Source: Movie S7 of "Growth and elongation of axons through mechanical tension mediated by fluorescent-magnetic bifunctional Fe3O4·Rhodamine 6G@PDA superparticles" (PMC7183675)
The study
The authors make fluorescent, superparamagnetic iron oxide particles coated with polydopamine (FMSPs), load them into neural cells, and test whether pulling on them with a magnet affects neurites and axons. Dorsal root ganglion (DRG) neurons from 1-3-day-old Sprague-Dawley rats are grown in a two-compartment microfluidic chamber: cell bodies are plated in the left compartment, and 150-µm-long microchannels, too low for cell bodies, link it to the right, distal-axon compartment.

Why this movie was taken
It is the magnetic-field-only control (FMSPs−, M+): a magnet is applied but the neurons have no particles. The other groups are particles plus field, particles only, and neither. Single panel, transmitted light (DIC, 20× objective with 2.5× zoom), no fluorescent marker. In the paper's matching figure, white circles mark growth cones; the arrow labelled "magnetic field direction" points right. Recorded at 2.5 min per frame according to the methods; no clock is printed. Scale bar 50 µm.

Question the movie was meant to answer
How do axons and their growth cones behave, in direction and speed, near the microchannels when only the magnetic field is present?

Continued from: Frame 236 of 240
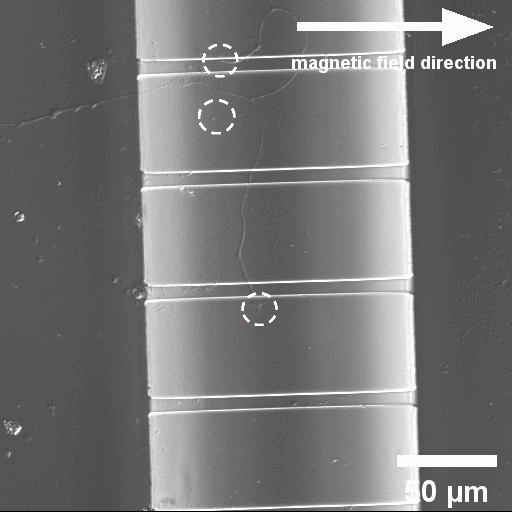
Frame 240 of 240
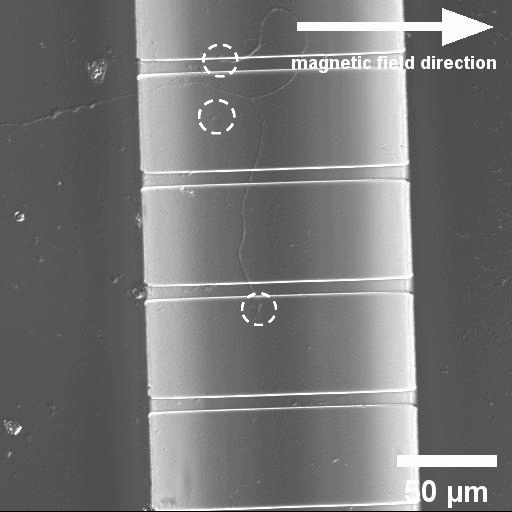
The growth cones remain stalled over these last 10 minutes. All three tracked positions hold to within a fraction of a micrometre, and the looped axon, the fork and the pioneer's shaft keep their courses. The pioneer's spread tip still shows an oblique streak under its block, and the streak's shape varies without progress. That would fit a paused cone turning over actin while its adhesions hold, though the variation is no larger than frame-to-frame flicker.

After roughly 10 hours, the tips sit about 40 to 57 µm past the barrier's edge, short of the 87 µm the leading cone once reached, and no axon has visibly emerged on the distal side. These axons branched, crossed channels sideways and looped back under a constant field. Without particles, their paths look governed by intrinsic motility, adhesion and wall contact, with no sustained bias along the field. This is two adhering axons and one side branch, so it illustrates the baseline rather than proving it.

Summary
A DRG axon grows by traction at its growth cone: actin protrusion and adhesion pull the tip, and microtubules probably stabilise the shaft behind. Over the first 50 minutes it passes beneath a barrier block beside a microchannel mouth and enters the channel from the side. By about 2 hours its tip has become two diverging cones. One stalls by about 3 hours and later withdraws several micrometres; the other, the pioneer, grows sideways across successive blocks and channels. Meanwhile a second axon runs across the cell-body compartment, meets the first at about 2.7 hours, and follows it under the block. From about 5 hours it leaves the pioneer and leads, reaches about 87 µm past the barrier's edge near 6.1 hours, then loops back toward the cell bodies. Behind the barrier, the two shafts zipper together while swellings slide toward the cell bodies. Paces range from about 8 to 80 µm per hour, with pauses. All tips are stalled by 10 hours, 40–57 µm past the edge, with none visible on the distal side.

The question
With the field alone, growth cones here show no sustained bias along it, and the movie partly answers the question. Early growth is distal (frames 1–21), as is the second axon's run to the barrier (frames 47–75), but both axons were already heading that way. Later growth separates heading from field: the pioneer crosses it (frames 75–240), while the leading cone turns sideways (frame 137) and back against it (frames 159–236). The fastest runs, near 80 µm per hour in the cell-body compartment, 60 distally and 50 obliquely, pass without lasting, so the field need not explain them. The limits are two axons in contact, tips often known only from circles that move evenly between marked points, so short-term rates are unreliable, and no matched no-field axon here; a small effect on speed cannot be excluded. In the paper's particles-plus-field movie a tracked tip does pass the distal edge, but its axons start farther along.

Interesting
1. The axons grow beneath the blocks, crossing channels sideways (frames 21, 137, 240). A thin gap under poorly sealed blocks is the likeliest explanation; I am fairly sure. Axons also cross blocks in the paper's other three groups, so channel guidance is weakened in all of them. Confocal z-stacks with labelled axons and dye in the medium would test it.

2. The leading cone keeps turning the same way until it makes a nearly closed loop (frames 127–206). Neurites in other cultures have a clockwise bias, driven by rotating filopodia [PMC5736583]; this loop runs anticlockwise as displayed, so that bias explains it only if the image is mirrored. Chance adhesion and wall contact are as likely. Many cones on open, uniform laminin, imaged with known orientation, would show whether turning has a preferred hand.

3. The second axon's cone spreads, touches the first axon and then tracks along it (frames 63, 75, 99), later leaving it where it bends (frame 127); the shafts then zipper toward the cell bodies (frames 159, 206). I am fairly sure of the following and the zippering. In olfactory axons zippering reflects adhesion competing with tension [PMC5478281]; here the forces are unmeasured. Blocking L1 or NCAM, or cutting one axon by laser, would test this, with sparse labelling to confirm two axons.

